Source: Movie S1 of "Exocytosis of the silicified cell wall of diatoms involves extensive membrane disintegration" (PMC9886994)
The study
Diatoms build rigid silica wall pieces (valves) inside a membrane-bound compartment, the silica deposition vesicle, just under the plasma membrane, and then secrete them. The authors use live confocal microscopy and electron microscopy in two species to ask what happens to the membranes.

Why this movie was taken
It is the live-cell time-lapse of Stephanopyxis turris, a chain-forming, capsule-shaped diatom whose neighbouring cells are joined by tubular silica linking extensions from the valve apex. Cultures were synchronized and recently divided daughter cells filmed. FM4-64, a dye that labels the plasma membrane, stays in the medium throughout and fluoresces only in a lipid environment; it appears to be the red signal. Purple is not explained; it may be chlorophyll autofluorescence, which was also recorded. Single view, 3D-rendered confocal data. No clock is printed; the methods give 2–4 h of imaging at intervals of 3–60 min, with this movie's interval not stated. Scale bar 10 µm.

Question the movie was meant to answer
How does the membrane label on the cell surface and around the linking extensions change, if at all, while new valves are made and secreted?

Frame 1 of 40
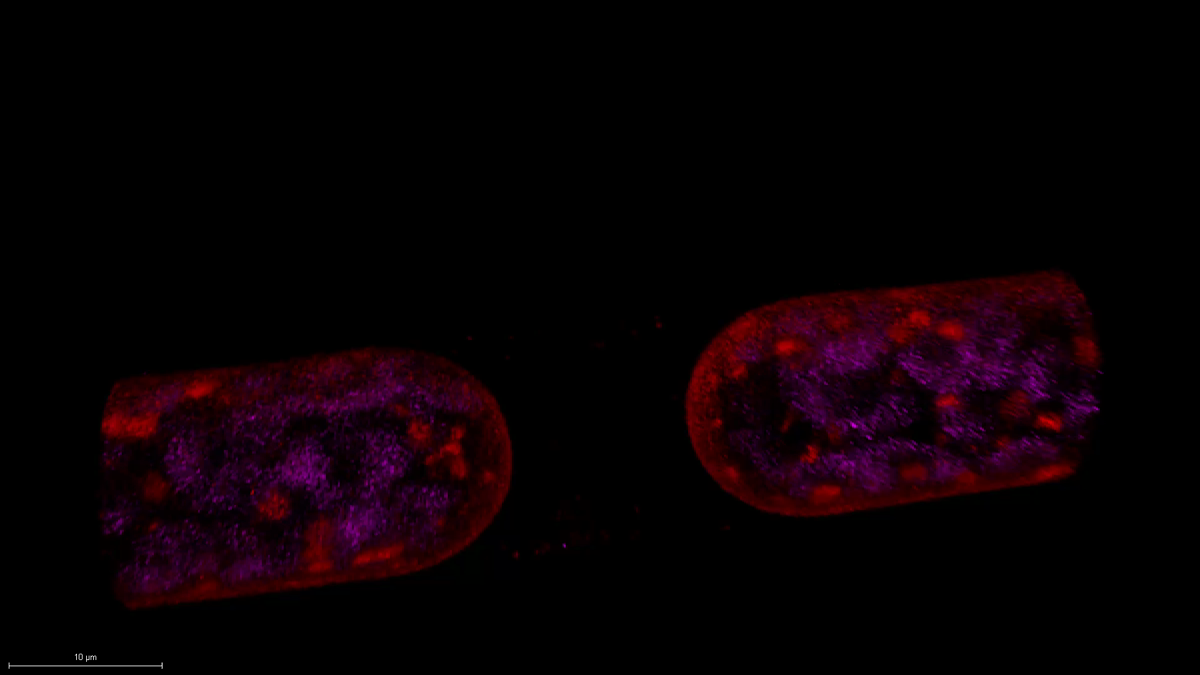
These are two recently divided *Stephanopyxis turris* daughters, facing each other with the domed ends where each must build a new valve to complete its wall. Diatoms mould a valve inside the silica deposition vesicle (SDV), pressed under the plasma membrane, and must then externalise a rigid object about as large as the cell face. If the SDV fused with the plasma membrane as in ordinary exocytosis, the cell would gain a great deal of surface membrane and have to retrieve it. Alternatively, the membranes outside the valve could be detached and shed. FM4-64, always present in the medium, should help tell these apart by showing where lipid stays, leaves or accumulates.

For now, the plasma membrane forms a smooth, continuous dome on each daughter, with no labelled tubes crossing the roughly 11 µm gap, so linking extensions are either not yet built or carry no detectable membrane. This fits a stage before or early in valve formation, though silica itself is unlabelled. Sparse puncta in the gap roughly align with the cell flanks and may be residue on the parental girdle still enclosing the pair. Bright internal patches are probably endocytosed dye, and the purple lobes are probably chloroplasts.

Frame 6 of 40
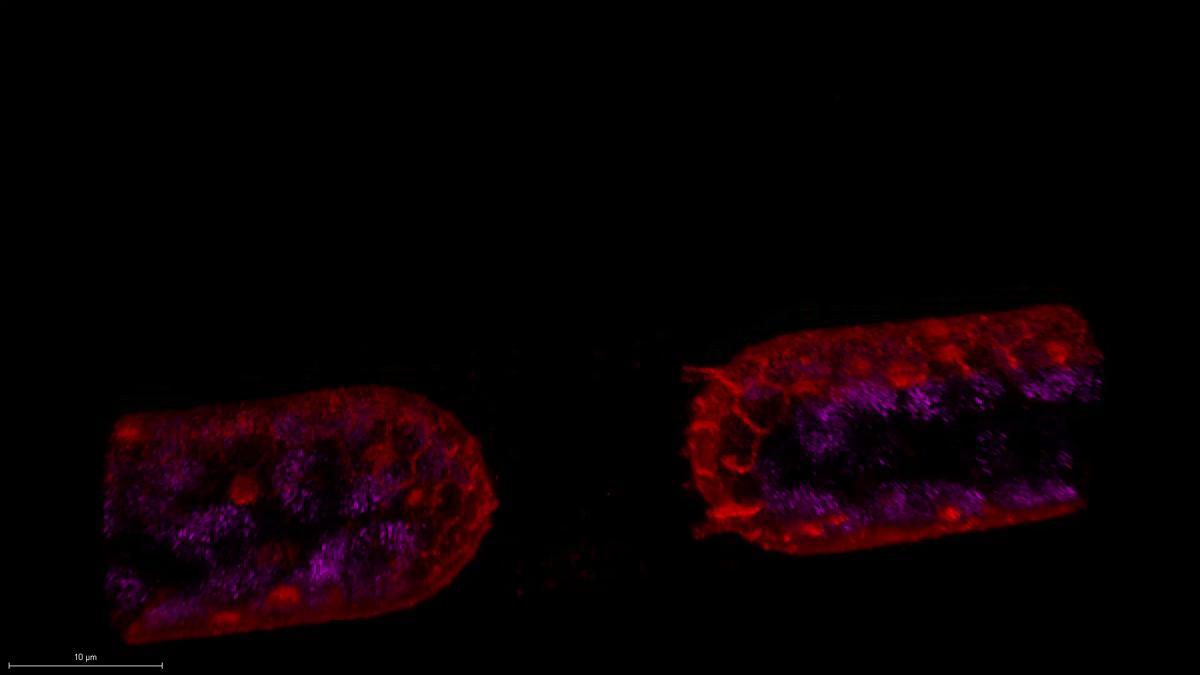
Both daughters are now adding the polygonal relief of their new valves, and the cell surface is being moulded to it. The right-hand daughter goes first: its smooth FM4-64 dome gains a honeycomb that sharpens steadily, then short labelled projections emerge at the shoulders and reach roughly 2–3 µm. Its sister follows about two frames later, now showing a fainter mesh and only small bumps, so the two run the same programme on separate clocks.

Electron microscopy of this species shows that the polygons are a secondary layer, laid on the outer side of a finely pored base layer, with the dome made before the cylinder [PMC11892497]. Silica deposition had therefore probably begun while the domes still looked smooth, and the honeycomb marks a later stage, when ridges inside the SDV are tall enough to push the overlying plasma membrane outward. SDV membrane reached by endocytosed dye could contribute; this label cannot separate the two. The projections are probably early linking extensions, grown while still membrane-covered. I see no sign of shedding, which suggests the valve has not yet been secreted.

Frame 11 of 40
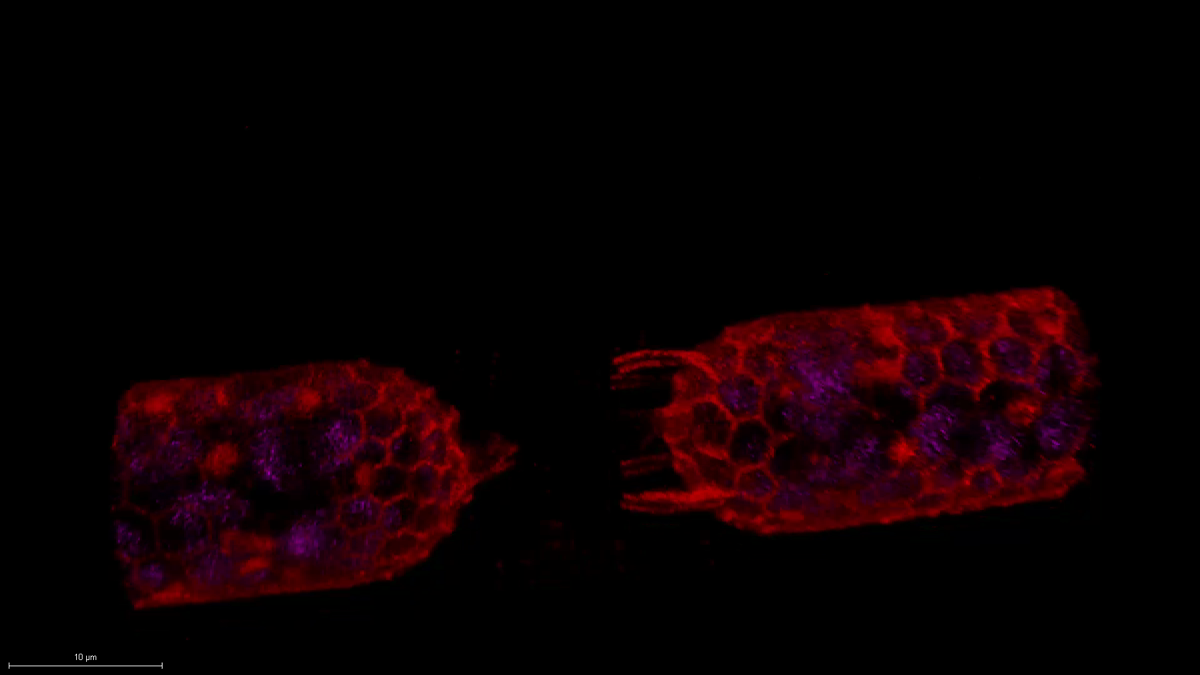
Both daughters are now extending their linking structures while the surface pattern spreads. The right-hand daughter's projections lengthen steadily, roughly doubling to about 6 µm from the shoulders. The sister's apex sends out its own narrow cluster, reaching about 3 µm, after its faint mesh has sharpened. The domes stay roughly 12–13 µm apart, so the tips approach by growth rather than by the cells moving together.

FM4-64 runs continuously from the cell surface to the tips, so the extensions still carry lipid, supporting growth inside a membrane sleeve. Several appear as paired parallel lines, probably membrane on both sides of a tubular or grooved extension, although neighbouring extensions could look similar. Silica deposition inside an elongating SDV probably drives this, with plasma membrane added or redistributed to cover it.

Polygons also appear along the right-hand daughter's flank, several frames after those on its dome. Part of that flank was already imaged, and nearly smooth, while the dome carried a sharp mesh, so the mantle is probably being patterned in its turn, in the dome-to-cylinder order known for this species [PMC11892497]. Further round the cell, the changing imaged surface could also be unmasking polygons. No membrane is visibly shed.

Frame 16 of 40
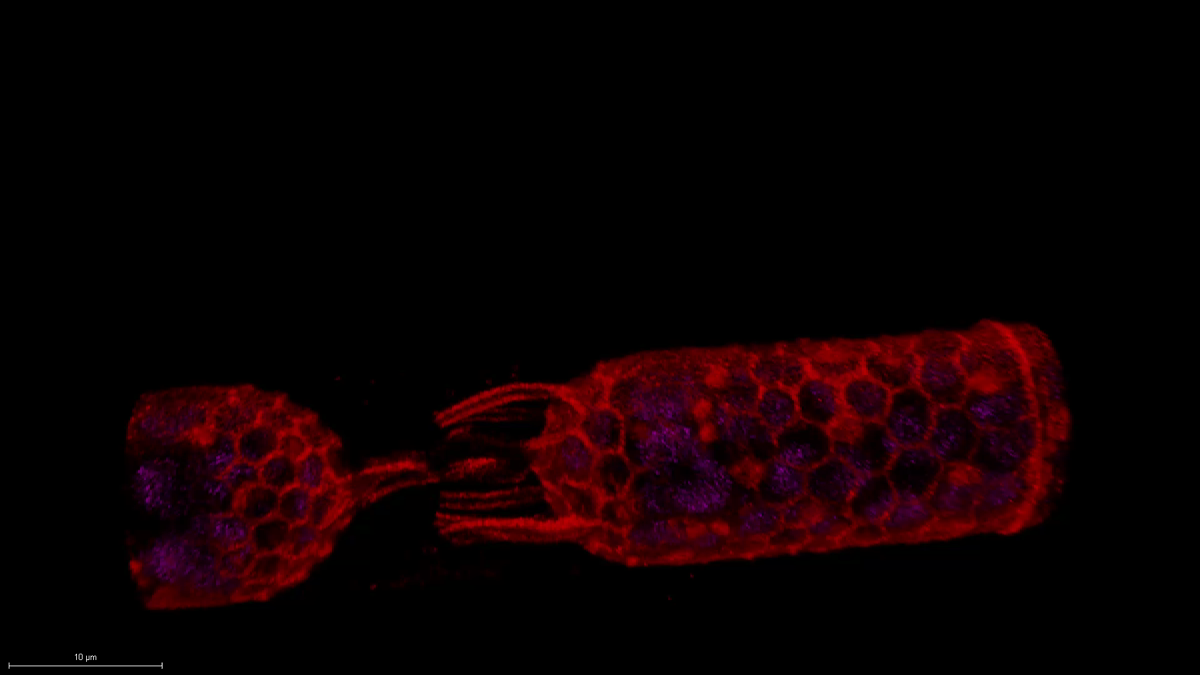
The two sets of linking extensions have now grown close enough to meet, at least in projection. The right-hand daughter's extend from about 6 to 9 µm, with tips advancing along a nearly common front, and the sister's short cone opens into distinct prongs of about 6 µm. The tip-to-tip gap closes steadily while the domes stay about 13 µm apart, again pointing to growth from both sides. Coordinated SDV elongation would explain the aligned front.

FM4-64 still lines the extensions to their ends. If membrane encloses both tips, their silica cannot yet be in direct contact; a rigid joint would probably require those membranes to open or be removed. Only the sister's central cluster meets its counterparts so far, and several outer extensions lack a visible partner.

The right-hand cell's polygons run almost to a bright ring at its far end, perhaps a valve margin or girdle edge. The ring appears as the pair drifts through the imaged volume, so it need not be newly formed. I see no shedding.

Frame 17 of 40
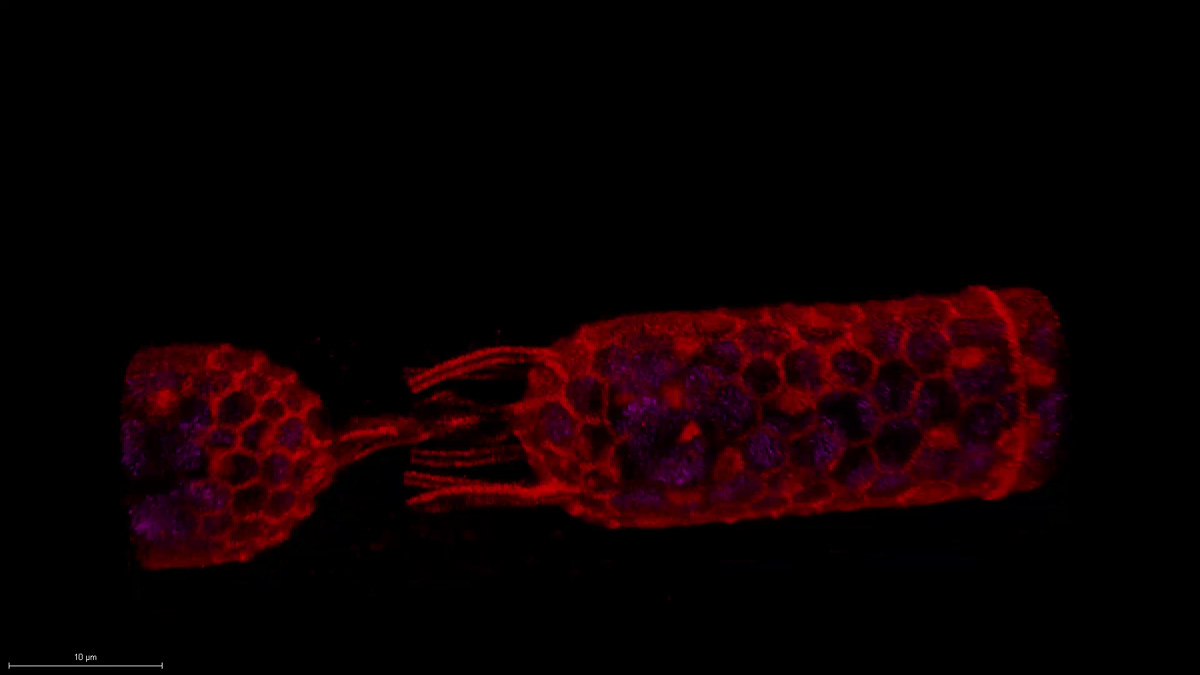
The linking extensions are still elongating, and the two sets now overlap instead of merely meeting. After allowing for the pair's drift, the right-hand daughter's tips advance by roughly 1 µm, to about 10 µm from the shoulders. The sister's central cluster reaches in among them while the domes stay 12–13 µm apart. In this projection I cannot assign every line in the overlap to one cell or tell whether any pair has joined; sliding past one another is equally possible.

FM4-64 still lines the extensions to their tips, so membrane supply or redistribution seems to be keeping pace with growth, and secretion of the extensions is probably still ahead.

On the right-hand flank, the polygons largely keep their arrangement while bright bodies and probable chloroplasts shift beneath them. This separates a stable, wall-associated pattern from the mobile cytoplasm, and favours an endosomal or other organelle identity for the bodies. I see no shed membrane.

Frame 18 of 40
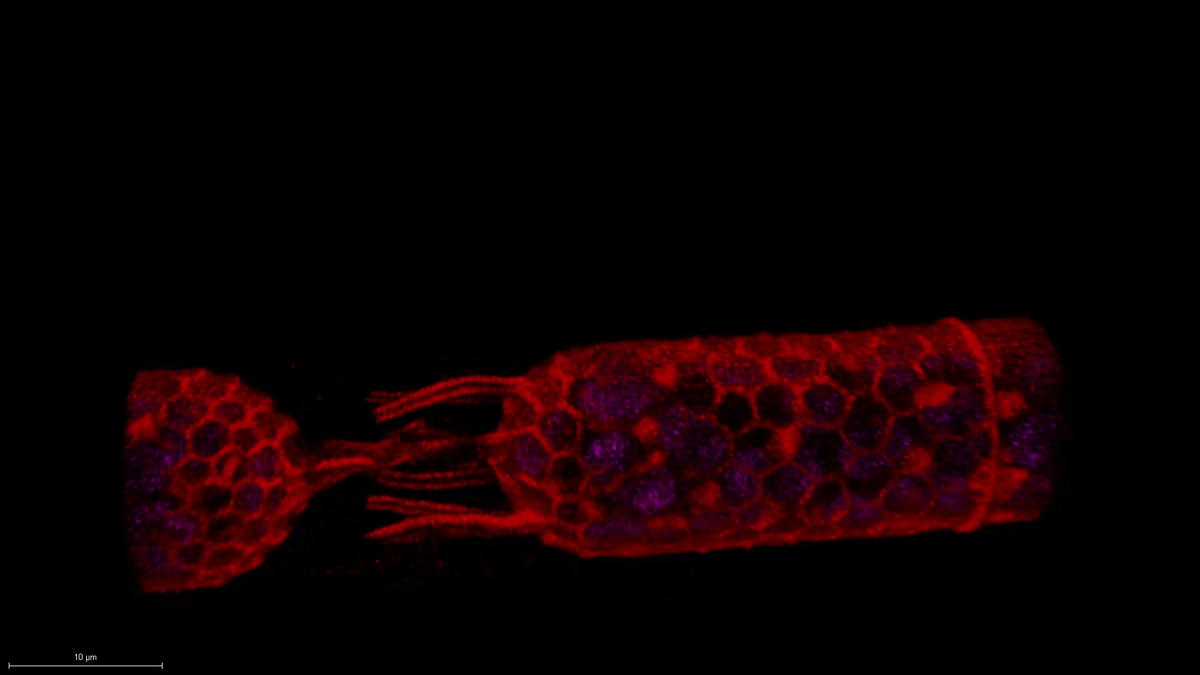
The linking extensions keep lengthening, but by a small step: allowing for drift, the right-hand daughter's tips gain under 1 µm. The domes stay 12–13 µm apart. The sister's central cluster still overlaps its counterparts without a joint I can resolve, and the outer extensions still end freely.

The clearer change is in the sister's wall pattern. Its honeycomb, sharpest on the dome until now, can be followed further back along the flank, while polygons already on the dome keep their arrangement. This would fit patterning spreading from valve face to mantle as the SDV expands at its margin, with the sister still behind its neighbour. A slight tilt or chloroplasts moving away from the surface could also unmask existing mesh, so one interval does not settle it.

On the right-hand flank, bright bodies and probable chloroplasts again shift beneath persistent polygons. FM4-64 still lines the extensions to their tips, with no shed membrane visible.

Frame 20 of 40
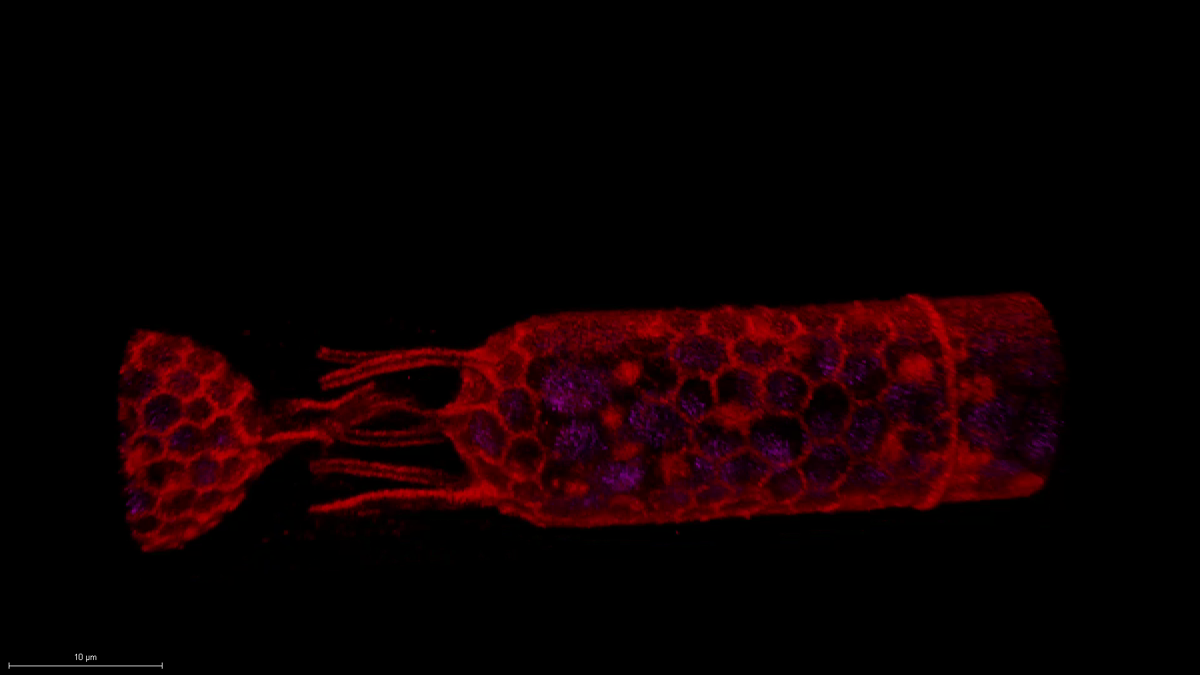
The right-hand daughter's free outer extensions are still lengthening, but slowly: after subtracting the pair's drift, their tips gain well under 1 µm. The central contact is not a simple tip-to-tip joint. One of the sister's prongs appears to reach well past its partner's tips, to about 4 µm from the right-hand dome, while the main prong ends about 7 µm from that dome and begins to turn aside at its end. The domes stay about 12 µm apart. Extensions sliding between one another, with some deflected where they touch, fit this better than tips docking end to end, although the projection cannot show whether any surfaces have joined.

FM4-64 still runs along both sides of most extensions to their ends, so I see no sign that the membranes have opened or been lost.

Drift now exposes more of the right-hand cell beyond its ring, where the surface lacks the honeycomb. The ring stands slightly proud of the cell outline, keeps its distance from the shoulder, about 30 µm, and moves with the polygons. This strengthens the reading of a valve margin bordering smoother girdle, with no lengthening of the patterned mantle detectable here. The sister's flank is leaving the imaged volume, so its proposed rearward patterning cannot be tested.

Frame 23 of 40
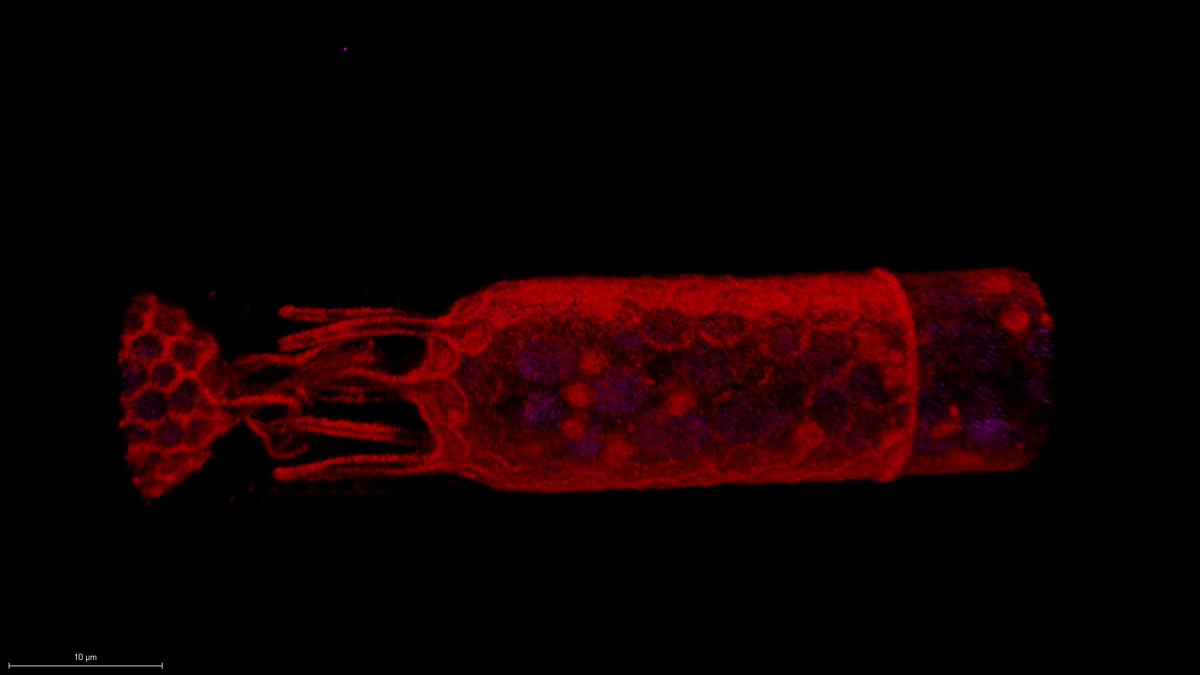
The right-hand daughter's surface has abruptly reorganised. Its flank honeycomb persists, then largely vanishes in the last interval, leaving broken arcs and a few outlines. In the same step FM4-64 brightens by nearly a third over the valve-bearing part of the cell, while the girdle beyond the ring does not change. The sister's mesh stays sharp, so dye failure or blur is unlikely, and a depth shift would not stop at the ring. Silica relief should not dissolve this fast, so the membrane has probably uncoupled from it. The start of valve secretion would fit: dye newly reaching a smooth membrane beneath the finished wall, with the outer membranes not yet gone, would give an extra labelled layer. I cannot resolve separate layers or see shed fragments.

The right-hand extensions remain labelled to their tips, now as thicker lines, and their free tips no longer advance detectably. Some tips round up into bright knobs, perhaps membrane gathering where growth has ended. The sister is still building. One prong advances about 2 µm, to within about 2–3 µm of the right-hand dome, its main prong curls into a clear hook, and another prong appears below it as an open loop. These are probably extensions deflected while growing among their neighbours.

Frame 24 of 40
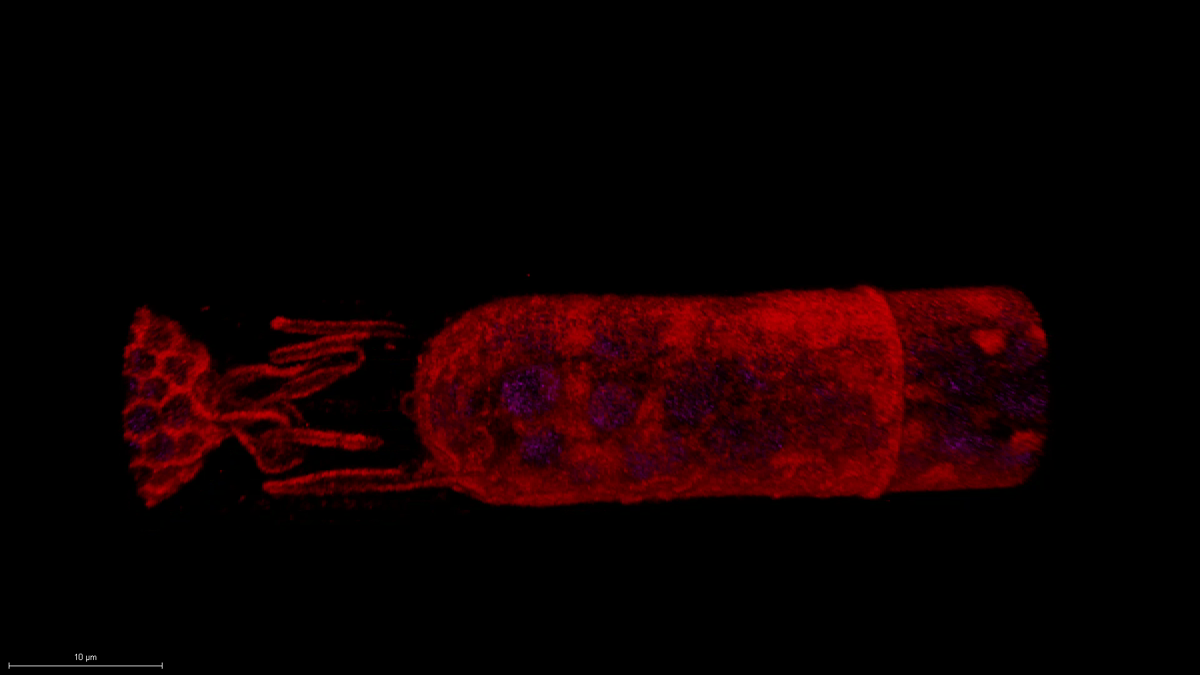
The right-hand daughter's plasma membrane is separating from its linking extensions, which strengthens the case for valve secretion. In one interval several extensions lose FM4-64 at their bases, leaving labelled outer lengths about 2–3 µm from the cell, while the lowest still appears continuous with the shoulder. A central pair of lines, already broken, loses its label altogether. Allowing for drift, the free tips keep their positions, so unlabelled silica probably still holds them in place.

The cell now has a rounded, nearly continuous dome in place of the scalloped apex, the last flank polygons have almost gone, and the labelled outline over the valve has narrowed by about 0.3 µm while the girdle keeps its width. A newly smooth plasma membrane beneath the finished valve would explain all three. Lipid stranded on the outer extensions favours detachment of the outer membranes over wholesale withdrawal into the cell. The diffuse extra label still ends at the ring, so it probably lies at the valve-bearing surface and not in the cytoplasm, although some retrieval remains possible.

The sister's honeycomb stays sharp, consistent with its later schedule and with a change specific to its neighbour. No fragments are visibly drifting away.

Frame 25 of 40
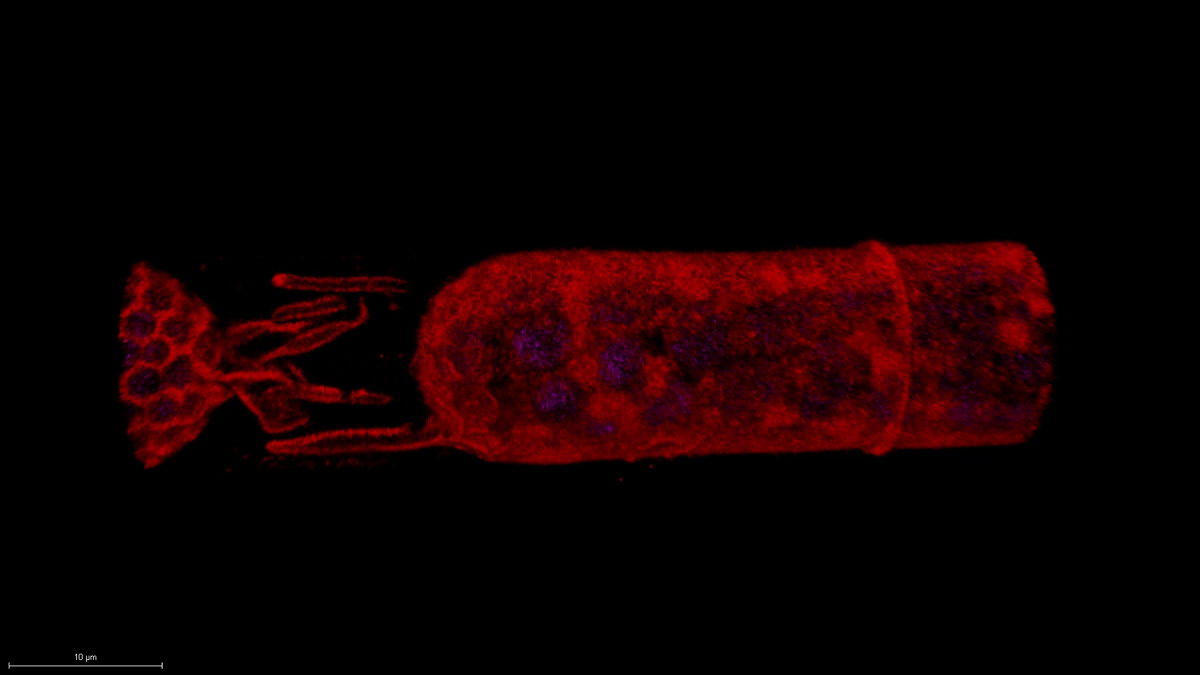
The right-hand daughter keeps its new smooth surface, and the lipid left on its linking extensions is beginning to break up. One central extension carried a continuous FM4-64 line in the last frame; it is now interrupted, with a short labelled piece about 2–3 µm long toward the dome. The membrane sleeve is probably tearing or beading along its silica support, though a slight tilt could dim part of it. The upper extension still has an unlabelled base and the lowest still reaches the shoulder, so detachment is uneven from one extension to the next.

Flank polygons have not returned although chloroplasts and bright bodies have moved, which makes a passing depth shift a poorer explanation for their loss. A few outlines persist on the dome, perhaps remnants of outer membrane. The cell has not collapsed, but its labelled outline over the valve has stepped inward: nearly 0.5 µm narrower than before the honeycomb went, it is now level with the unchanged girdle. That fits loss of membrane outside the wall, with an intact plasma membrane beneath it, better than shrinkage of the whole cell. Two puncta beside the flank could be shed membrane, but similar specks appeared earlier. The sister's mesh remains sharp, so it has probably not begun secretion.

